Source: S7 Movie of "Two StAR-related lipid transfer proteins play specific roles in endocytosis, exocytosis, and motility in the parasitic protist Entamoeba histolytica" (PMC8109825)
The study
The authors silence or overexpress two START-domain lipid transfer proteins, EhLTP1 and EhLTP3, in trophozoites of the parasitic amoeba E. histolytica. They test what each does in uptake of fluid and of mammalian cells, secretion and movement, and film where the GFP-tagged proteins are in living cells.

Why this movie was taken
It belongs to the live imaging of pinocytosis (uptake of surrounding fluid); a companion movie films GFP-EhLTP1 in the same way. Live trophozoites carry GFP-EhLTP3 (green, the overexpressed tagged protein). Red is RITC-dextran, a fluid-phase marker added to the medium at 2 mg/ml; it marks the outside fluid and fluid the cells have taken in. Not every amoeba in the field shows visible green. Single merged two-colour panel, Zeiss LSM780, 63x oil objective, 35 °C. 24 frames; no clock is printed and the frame interval is not stated for this movie. Scale bar 10 µm.

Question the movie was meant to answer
Where is GFP-EhLTP3 in the cell while the amoeba takes up fluid, and does its distribution change, or not, where uptake happens?

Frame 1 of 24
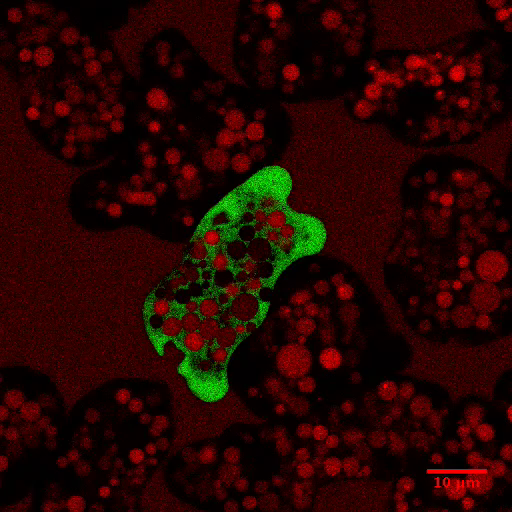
Entamoeba trophozoites feed and sample their surroundings by pinocytosis. Actin-driven folds of plasma membrane enclose medium, and the resulting vesicles move inward, where they fuse, mature and either digest or return their contents. RITC-dextran stays in the fluid phase, so it traces that route. EhLTP3 has a START domain, a fold that typically holds a lipid in a pocket and carries it between membranes; the movie asks whether GFP-EhLTP3 gathers where membrane is being folded in.

Uptake is already well under way. Nearly every amoeba, with or without visible GFP, is packed with dextran-filled vacuoles, many brighter than the medium, so they probably concentrate their contents by losing water. The one clearly expressing cell also holds dark vacuoles that contain little or no dextran, perhaps compartments the tracer has not yet reached.

GFP-EhLTP3 fills this cell's cytosol and is excluded from the vacuole interiors, with no distinct rim around them. It looks strongest in the blunt lobes at both ends, probably because these pseudopod-like regions hold few vacuoles. Near one end, two lips flank a notch of outside fluid, a candidate pinocytic cup. GFP reaches into both lips without obvious enrichment along the notch; later frames must show whether it closes.

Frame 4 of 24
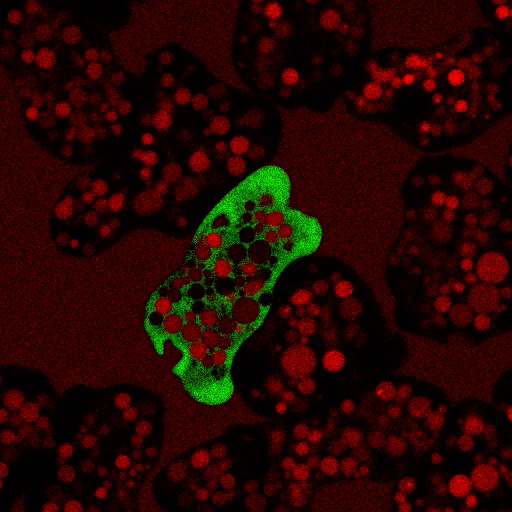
The candidate pinocytic cup in the GFP-EhLTP3 cell is still open. Its outer lip, on the side of the bottom lobe, has pushed slightly outward and the pocket looks a little rounder, about 3 µm across, but the lips have not met and no vesicle has separated. This fits slow cup growth driven by actin, although a simple fold between two lobes would look the same. GFP-EhLTP3 fills both lips. It is about a third brighter there than in the vacuole-crowded cytosol behind the pocket, yet dimmer than in the clear bottom lobe, and no line follows the cupped membrane. The difference may only mean that lips hold no vesicles, so local recruitment is not shown.

Inside this cell, the large dark vacuoles remain dark beside dextran-filled ones, so neighbouring compartments are not freely mixing their contents over this interval.

An amoeba without visible GFP moves more: its lobe advances into the medium, and dextran vacuoles are carried into it. Cortical contraction probably drives this cytoplasmic flow, so vacuole arrival there need not mean new uptake.

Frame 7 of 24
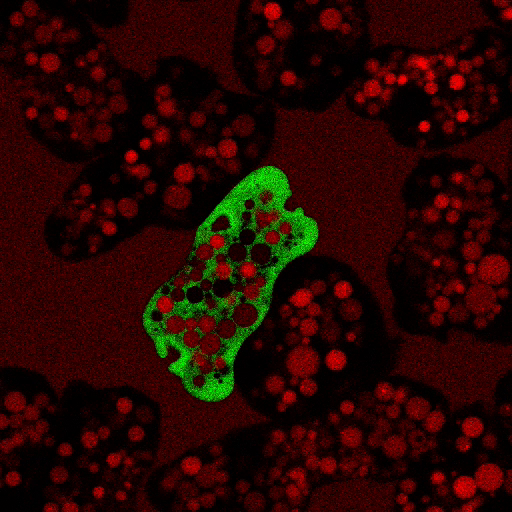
The GFP-EhLTP3 amoeba is now shaping its surface for uptake at two places. At the first cup, the lips have drawn toward each other, narrowing the mouth around a smaller, rounder pocket that still opens to the medium. This makes a closing pinocytic cup more likely than a passive fold between lobes, though no vesicle has pinched off. At the opposite end, the shallow cleft between two lobes has deepened into a small notch, and a thin lip has risen beside it, probably through local actin assembly.

GFP-EhLTP3 extends into the lips at both sites but draws no line along the indented membrane. At the first cup, the zone within about 1 µm of the pocket has brightened and now approaches the clear bottom lobe. Cytosol cleared of vesicles by actin could do this, as could a membrane-bound fraction blurred into the cytosol.

Inside, one dextran vacuole in the middle of the cell nearly doubles its visible area and brightens. It may be rising into the focal plane or gaining dextran by fusion, so it is not clear evidence of delivery. The adjoining amoeba without visible GFP keeps extending its lobe.

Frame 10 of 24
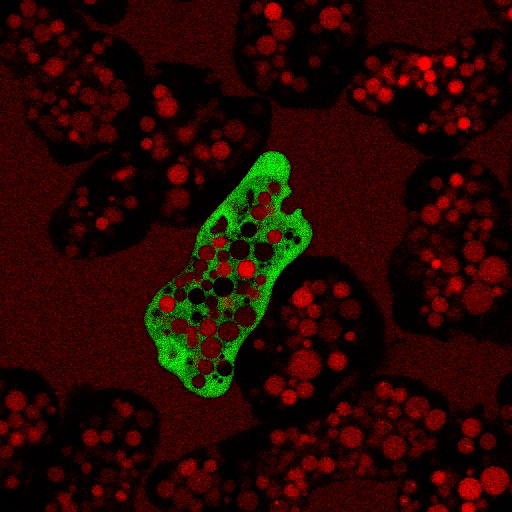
The GFP-EhLTP3 amoeba has closed its first pinocytic cup. The lips by the bottom lobe met between frames 8 and 9 and sealed off a pocket of dextran-containing medium, which favours a true cup over a passive fold. The pocket was already narrowing while open, and the closed profile then shrank at once to a small spot just inside the surface. The new pinosome may be losing fluid, but it may equally be sliding out of the optical section, and a connection to the outside above or below that plane cannot be excluded.

GFP-EhLTP3 now forms a collar, 1 to 1.5 µm wide, around this spot. The collar is as bright as the clear bottom lobe and clearly brighter than the cytosol farther in, but it is too broad to be a membrane line. In E. histolytica, F-actin wraps new macropinosomes for about a minute (PMC11560011). Such an envelope could exclude vesicles and leave clear, GFP-rich cytosol, or EhLTP3 could gather there.

At the opposite end, the second notch has deepened and widened between two raised lips but stays open. The lobe beside it has pushed forward, its tip filled with GFP-rich, vacuole-free cytosol while the vacuoles stay behind. The central dextran vacuole stops brightening.

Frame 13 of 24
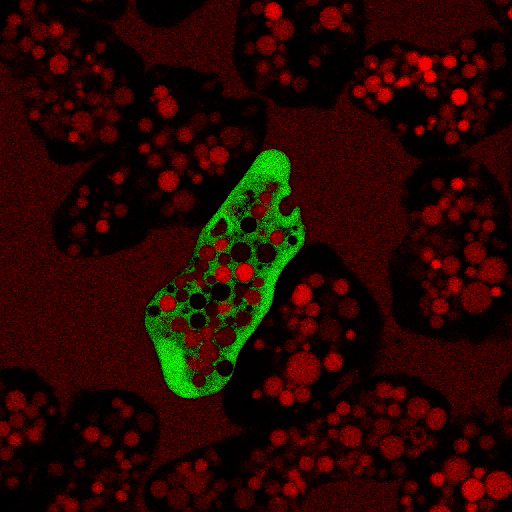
The GFP-EhLTP3 amoeba has finished reshaping its first uptake site into a smooth, advancing lobe. The small pinosome just inside the surface faded and was gone from the plane by this frame, while the uneven outline left by the lips smoothed out. It may have shrunk, fused or moved out of plane, so its fate is unknown. The GFP signal there did not disappear with it. It brightened and spread through a wide, vacuole-free zone, which weakens the case for recruitment to the pinosome and favours cytosol flowing in as the lobe grows. The vacuoles stay packed behind this zone, probably excluded by cortical actin.

At the opposite end, the second cup is maturing. Its outer lip has lengthened and curled inward, enclosing a rounder pocket behind a narrower mouth that remains open. GFP-EhLTP3 reaches the lip's tip without a line along the cup membrane, although cytosol within about 1 µm of the pocket is brighter than cytosol deeper in.

The large dextran-poor vacuoles remain dark, so they still receive little of the incoming fluid.

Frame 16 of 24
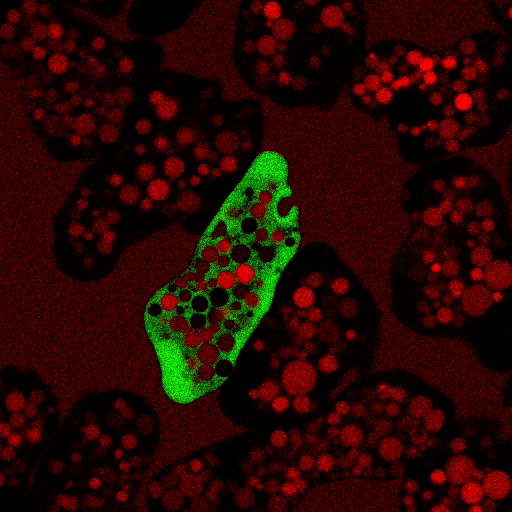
The GFP-EhLTP3 amoeba keeps working its second cup toward closure. The outer lip has thickened and curls further toward the opposite lip, probably by continued actin assembly, so the pocket is rounder and slightly larger, nearly 3 µm across. It still opens to the medium through a narrow mouth. GFP-EhLTP3 now lines the cup as a diffuse collar about 1 µm deep, roughly 1.4 times the cell's typical level, while the cytosol just behind it is no brighter than elsewhere. It is not a membrane line and does not exceed the clear lobe tips. It could be EhLTP3 gathering at the cup or cytosol swept free of vesicles by cup actin. The lobe at the first uptake site has advanced and tapered, and its vacuole-free zone persists without a new cup.

The neighbouring amoeba without visible GFP shows how such lobes form. A clear bulge, empty of vacuoles, first swells from its tip; dextran vacuoles then flow in behind. Pressure from cortical contraction probably pushes out clear cytoplasm first, before larger organelles follow. These vacuoles were carried there rather than formed by uptake at that tip.

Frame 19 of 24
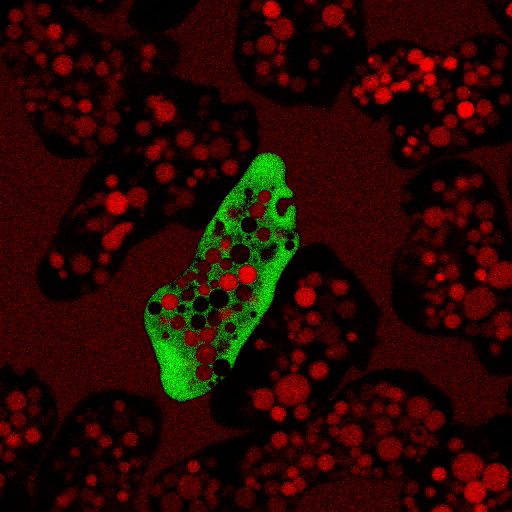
The GFP-EhLTP3 amoeba is still bringing its second cup toward closure. The lips have drawn closer, leaving a slightly smaller, rounded pocket with only a slim mouth to the medium; no separate pinosome is visible. GFP-EhLTP3 fills both lips, and the collar around the cup has brightened to match the clear lobe beside it, while the cytosol behind is unchanged. Its distribution is therefore changing locally as the cup narrows. The collar remains about 1 µm deep without a membrane line, so vesicle-free, actin-rich cytosol explains it as well as binding does. The cell's large dark vacuoles stay dextran-poor, and its opposite lobe has nearly stopped advancing.

The neighbouring amoeba without visible GFP changes more. Its lobe keeps lengthening while large dextran vacuoles stream from the cell body into it, consistent with contraction-driven cytoplasmic flow. On the way, a large and a small vacuole come together and form one elongated, dextran-filled profile. This may be fusion before the membrane rounds up, but flow could be pressing two vacuoles together or stretching one, and movement during the scan could exaggerate the shape. A later rounded vacuole would favour fusion.

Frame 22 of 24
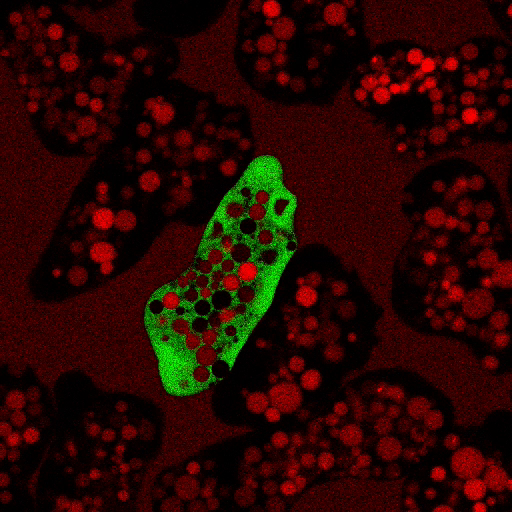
The GFP-EhLTP3 amoeba has now closed its second pinocytic cup. The lips met late in the interval, and a continuous bridge of GFP-filled cytoplasm separates the pocket from the medium in this plane. The enclosed profile is small and angular, so its membrane has probably not yet rounded into a taut vesicle. It lost about a quarter of its area as the lips met, so squeezing may have begun before the seal. A remaining opening above or below the plane cannot be excluded.

GFP-EhLTP3 encircles the pocket as a complete collar about 1 µm wide, about 1.5 times the cell's typical level and slightly brighter than the nearby clear lobe. The older vacuoles in this plane have no such collar. This repeats the first closure and fits association with the cup, but the collar is not a sharp membrane rim, and vesicle-free cytosol inside an actin envelope remains possible.

In the neighbouring amoeba without visible GFP, the elongated dextran vacuole has progressively rounded into one nearly spherical profile, which favours the earlier fusion reading. It looks larger than the two parts should make, so it probably also moved further into the plane. A smaller vacuole now touches it but remains distinct, perhaps docked. Another amoeba has pushed out a clear, vacuole-free bulge, again probably driven by internal pressure.

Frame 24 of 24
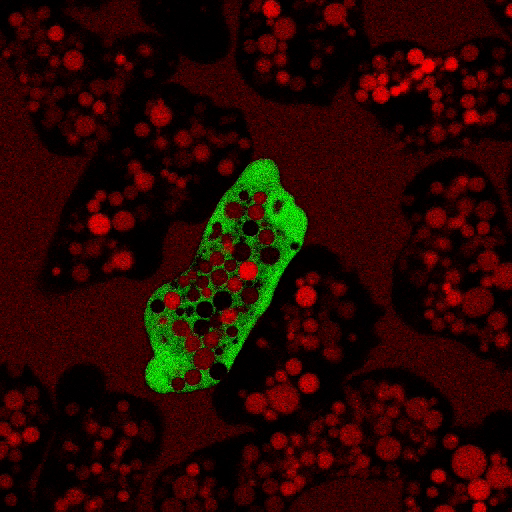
The GFP-EhLTP3 amoeba repeats at its second uptake site what it did at the first: after the cup closes, the enclosed pocket shrinks and cytoplasm swells past it. The pocket falls to less than half its frame-22 area, most sharply in the last step, while a smooth GFP-rich bulge advances beside it. Membrane or fluid may be leaving the pinosome, but it could also be slipping out of plane. Its dextran signal does not rise as it shrinks, so nothing shows that its contents are being concentrated.

GFP-EhLTP3 still surrounds the pocket, but the collar now merges with the equally bright, vacuole-free bulge. At the opposite end, a rounded lobe appears abruptly in the last step, almost as bright although no cup is visible there. So clear cytosol alone reaches the collar's brightness. A neighbour without visible GFP likewise pushes a clear bulge from the flank of its lobe, and a nearby dextran vacuole shifts toward it.

Across both closures, GFP-EhLTP3 stays mainly cytosolic and builds a diffuse collar around the closing cup. Binding to the cup remains possible but is not separated from bright, vesicle-free cytosol.

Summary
Entamoeba trophozoites take up fluid by folding plasma membrane around medium, probably with actin-driven lips, then sorting and fusing the resulting vacuoles. Uptake was already well under way in frame 1, with nearly every amoeba full of RITC-dextran vacuoles. No clock is given, so times are frame numbers.

The amoeba expressing GFP-EhLTP3 completed two apparent uptake events in this plane. Its first cup, about 3 µm across, was open in frame 1, narrowed by frame 7, closed by frame 9 and had left the plane by frame 13, replaced by a smooth lobe. A second cup appeared at the opposite end by frame 7, curled its lip by frame 13, kept a slim mouth at frame 19, closed by frame 22 and shrank by frame 24. GFP-EhLTP3 filled lips, lobes and bulges alike and formed a collar around both pockets as they closed.

A neighbour without visible GFP extended a lobe, carried dextran vacuoles into it and probably fused two of them (frames 17 to 22).

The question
GFP-EhLTP3 is mainly cytosolic, but its distribution does change where uptake happens. A diffuse collar, about 1 µm wide, builds around each closing cup (frames 4 to 10 and 13 to 22). At the second cup it rises from about 1.4 to 1.5 times the cell's typical level while the cytosol behind stays unchanged. The older vacuoles measured in this cell lack it. No sharp rim follows the membrane.

The collar fits association with the cup, but does not prove it. Clear lobes without cups are as bright, and in the companion movie of GFP alone, lobes and the rim of a pocket forming between two lobes reach about 1.3 to 1.4 times the cell's level. In E. histolytica, F-actin wraps new macropinosomes for about a minute (PMC11560011), which could exclude vesicles and leave brighter cytosol.

The movie answers partly. One cell, two closures, one optical plane and an overexpressed protein cannot separate weak binding from clear cytosol, and localisation alone does not show whether EhLTP3 helps uptake.

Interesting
1. Large dextran-poor vacuoles persist beside dextran-filled ones throughout. They may be a separate or late compartment that incoming fluid reaches slowly. Acid quenching is unlikely because rhodamine is largely insensitive to pH. Persistence is clear; identity is a guess. Longer loading, plus lysosomal and other endosomal markers, would test this.

2. Both pockets began to shrink while still open and kept shrinking after closure, and a smooth GFP-rich lobe or bulge advanced beside each. Converging lips may squeeze fluid out before the seal, with membrane or water retrieval and local cortical relaxation afterwards. The second pocket's dextran did not brighten, so concentration is not shown. I am moderately sure of the sequence but not of its cause, since pockets may leave the plane. Fast volumetric imaging with membrane and actin markers would tell, as would actin or myosin inhibition.

3. In the neighbour, two dextran vacuoles became one elongated profile by frame 19 and rounded by frame 22. This suggests that fusion can build large vacuoles during cytoplasmic streaming. I am moderately confident: the final profile is larger than the two parts explain, so movement into the plane also contributed, and one event could be chance overlap. Mixing of two sequentially loaded dextrans would confirm it.

